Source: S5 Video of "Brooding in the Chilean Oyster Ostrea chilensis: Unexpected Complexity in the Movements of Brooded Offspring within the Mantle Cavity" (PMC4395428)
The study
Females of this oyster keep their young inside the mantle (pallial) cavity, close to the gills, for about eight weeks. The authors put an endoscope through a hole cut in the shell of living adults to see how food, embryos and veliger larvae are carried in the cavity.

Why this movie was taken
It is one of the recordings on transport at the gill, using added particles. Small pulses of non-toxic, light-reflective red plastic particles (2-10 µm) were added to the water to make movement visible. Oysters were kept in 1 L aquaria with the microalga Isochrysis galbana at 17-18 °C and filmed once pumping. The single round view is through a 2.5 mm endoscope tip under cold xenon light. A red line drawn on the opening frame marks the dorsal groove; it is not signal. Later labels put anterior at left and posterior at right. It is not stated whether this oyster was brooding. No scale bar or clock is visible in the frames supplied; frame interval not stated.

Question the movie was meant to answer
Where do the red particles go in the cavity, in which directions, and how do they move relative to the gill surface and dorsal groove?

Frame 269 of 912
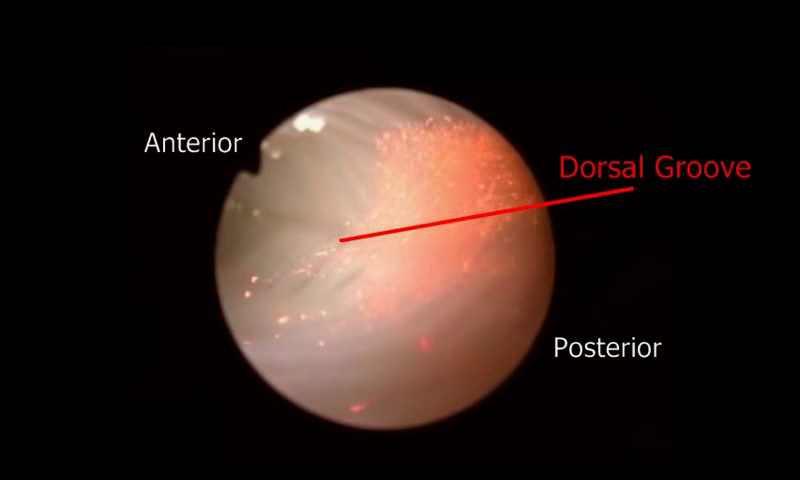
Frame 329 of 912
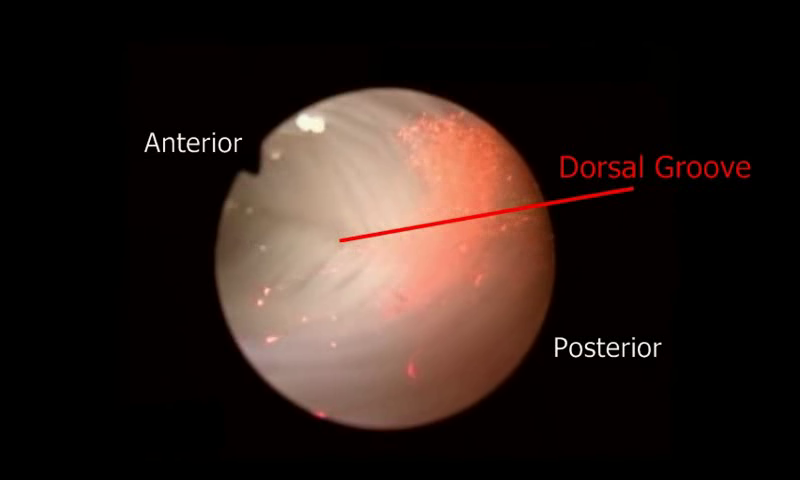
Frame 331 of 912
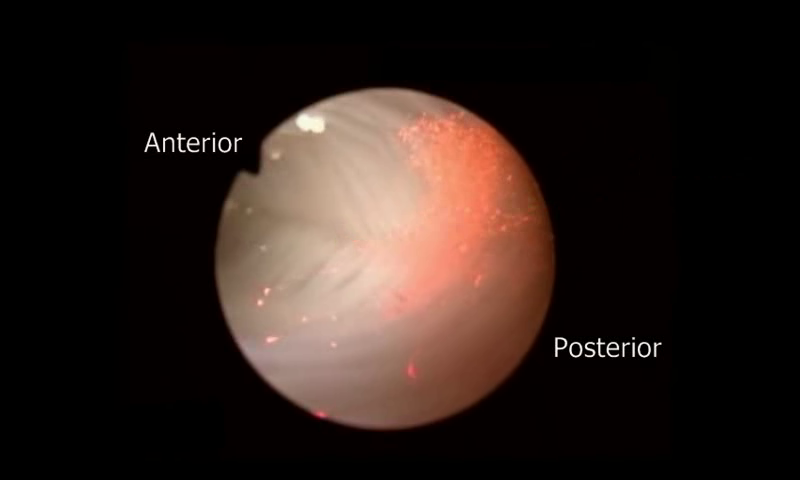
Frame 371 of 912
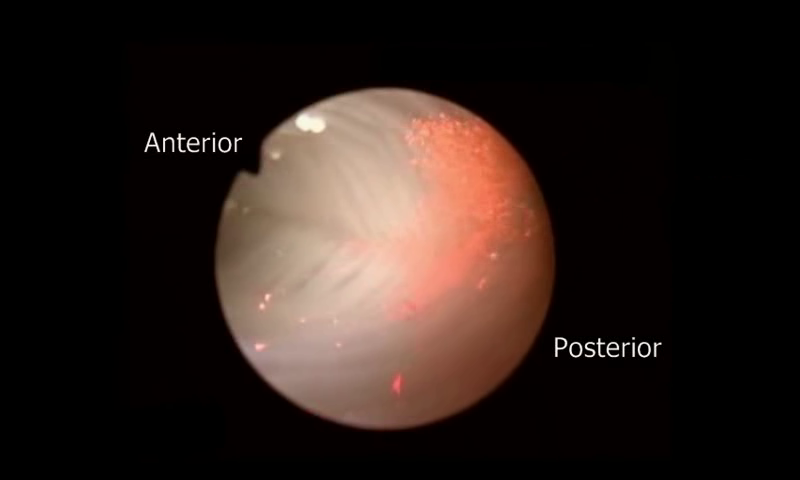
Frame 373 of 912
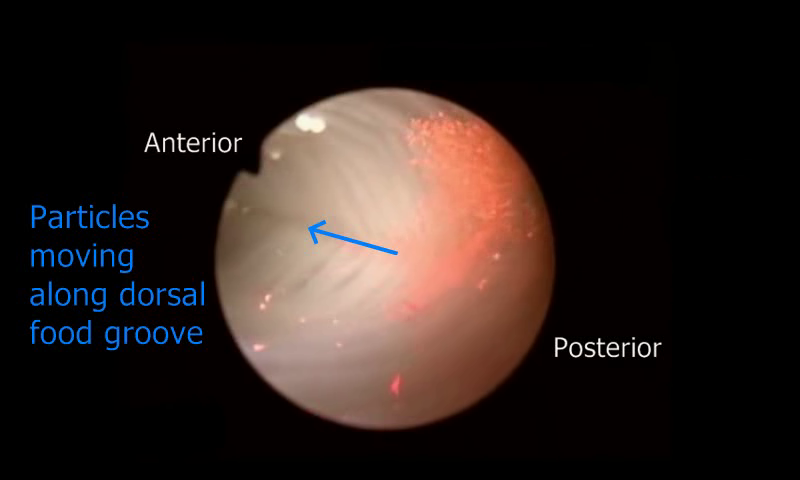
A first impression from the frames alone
The same two grains reverse along the body axis: posterior first, then ventral, then anterior and out of view. Seen: the pair drifts posteriorly and ventrally from about frame 183, with shrinking posterior steps. It moves almost only ventrally around frames 371-475, then turns anteriorly and speeds up from about frame 495 until it reaches the anterior edge near frame 625, with its two members drawing apart. My notes described these legs separately, and the summary gave 'different grains' as the weakness of the turning-path claim. One continuous track removes much of that weakness. Inference: the pair crosses a boundary between a posterior current and an anterior one, either by moving farther from the groove or by settling closer to the ciliated surface. Such a crossing would let suspended material, or embryos in a brooding female, pass from the counter-current back into anterior transport and so recirculate. A change of the whole current with time is less likely, because other material moves both ways throughout.

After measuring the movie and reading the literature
Drifting grains reverse together beside oyster gill
In one recording inside a living oyster, a pair of tracer grains drifted toward the rear, stalled and then travelled forward, and every other trackable grain on that gill face lost rearward speed in the same two periods, which suggests that the current itself shifted rather than that the pair merely crossed a fixed boundary.

What cannot be tested here comes first. No depth, valve or pumping record exists, no second animal shows sparse grains, and no recording lacks the added pulse. The cause of what follows is therefore unknown, and it rests on one movie.

The same pair of tracer grains does drift backward along the oyster, stall, and go forward. Tracked in every decoded frame, it moves posteriorly at about 0.29 px/frame, stalls axially from about frame 360 to 460 while still drifting ventrally, then moves anteriorly at up to 0.28 px/frame and leaves near frame 625. The two spots merge briefly, so their separate identities are lost, but no other grain is near enough to replace them. The gill shifts axially by at most about 1.4 px, by a registration that recovered known shifts.

The first reader preferred a boundary crossed in space and thought a change in time less likely. The other grains reverse that order. With all tracks kept by fixed limits, 6 of 6 grains became more anterior between frames 270 and 350, and 5 of 5 between 450 and 530, while three comparison intervals were mixed. Shared acceleration across 17 tracks exceeded circular-shift chance, p=0.0003. One grain, G, stayed 102-108 px from the groove line yet went from +0.24 to -0.17 px/frame, so moving away from the groove cannot explain its reversal.

Several measurements limit this. C turned near frame 200 and d near 311; d later turned posterior again while its neighbours did not. Near the groove at right, grains ran posteriorly through the first slowing. One pair of acceleration series was anticorrelated, and models of place or time predicted poorly for left-out grains. The best reading is two opposed streams whose limit shifts with time, with ventral drift adding to it. Settling toward the surface is not excluded.

The source paper reports a counter-current that is not constant and opposite motions at once, and plots only mean speeds in Figs 10 and 11; it shows no particle reversal or timing. Unsteady bivalve flow is known in Mytilus. S4, S10 and S11 could not repeat the test. This is a modest new case of a known kind. Recirculation of embryos by this route is inference only.

A decisive test would record sparse beads at two focal depths, without a fresh pulse and with valve gape, to see whether reversals follow time, place or depth.

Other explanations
1. Fixed boundary crossed by ventral drift (first reader). FOR: A, E, d turn 77-88 px from the groove line; the pair and E drift ventrally; opposite streams coexist. AGAINST: G turns at constant distance; speeds change in shared periods. As sole cause about 20%; as a contributor likely.
2. Settling onto the ciliated surface, then carriage along it. FOR: plicae lie at about 136-140 deg in the image and the late path of the pair runs closer to them. AGAINST: shared timing; E returns nearly horizontally; d turns back. Depth unmeasured, so not excluded. About 10%.
3. Flow from the added pulse dying away. FOR: the posterior sweep follows the addition, and posterior motion on this face fades. AGAINST: near-groove posterior grains keep or gain speed to f420. As sole cause about 5%; cannot be tested without a no-pulse movie.
4. Endoscope or tissue motion, splice, playback change, grain swap: excluded in practice.

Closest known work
Nearest opened: PMC4395428 (source). Same: opposed streams, a non-constant counter-current, an embryo mini-cycle. Different: no single-particle axial reversal or shared timing; its anterior stream is close to the DFG, whereas these grains return farther ventral. Left as new: reversal of the same grains, in shared periods, in 1 recording. PMC5087679 (passages opened; Mytilus): non-periodic exhalant cycles, intermittent suction and gill 'zippering' that modulates inflow; same kind of unsteadiness, but not reversal over a lamella. PMC5862459 (abstract only; paddlefish models): vortices suspend and transport particles; different geometry. Earlier oyster endoscopy outside the open collection (for example the paper's ref 16) was not read.

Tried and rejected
First tracking used wrong seed coordinates. A patch registration failed its control and a later version had a sign error; only the corrected one is used. Earlier counts of 7 of 7 and a synchrony test on grains chosen after viewing (p=0.008) are replaced by the objective set. A check reversal and same-place lists contain fixed pixels at the aperture rim and were not used wholesale. Place and time models were not decisive. S10/S11 kymographs were too crowded to follow one embryo. Seven searches, limited to open titles and abstracts.

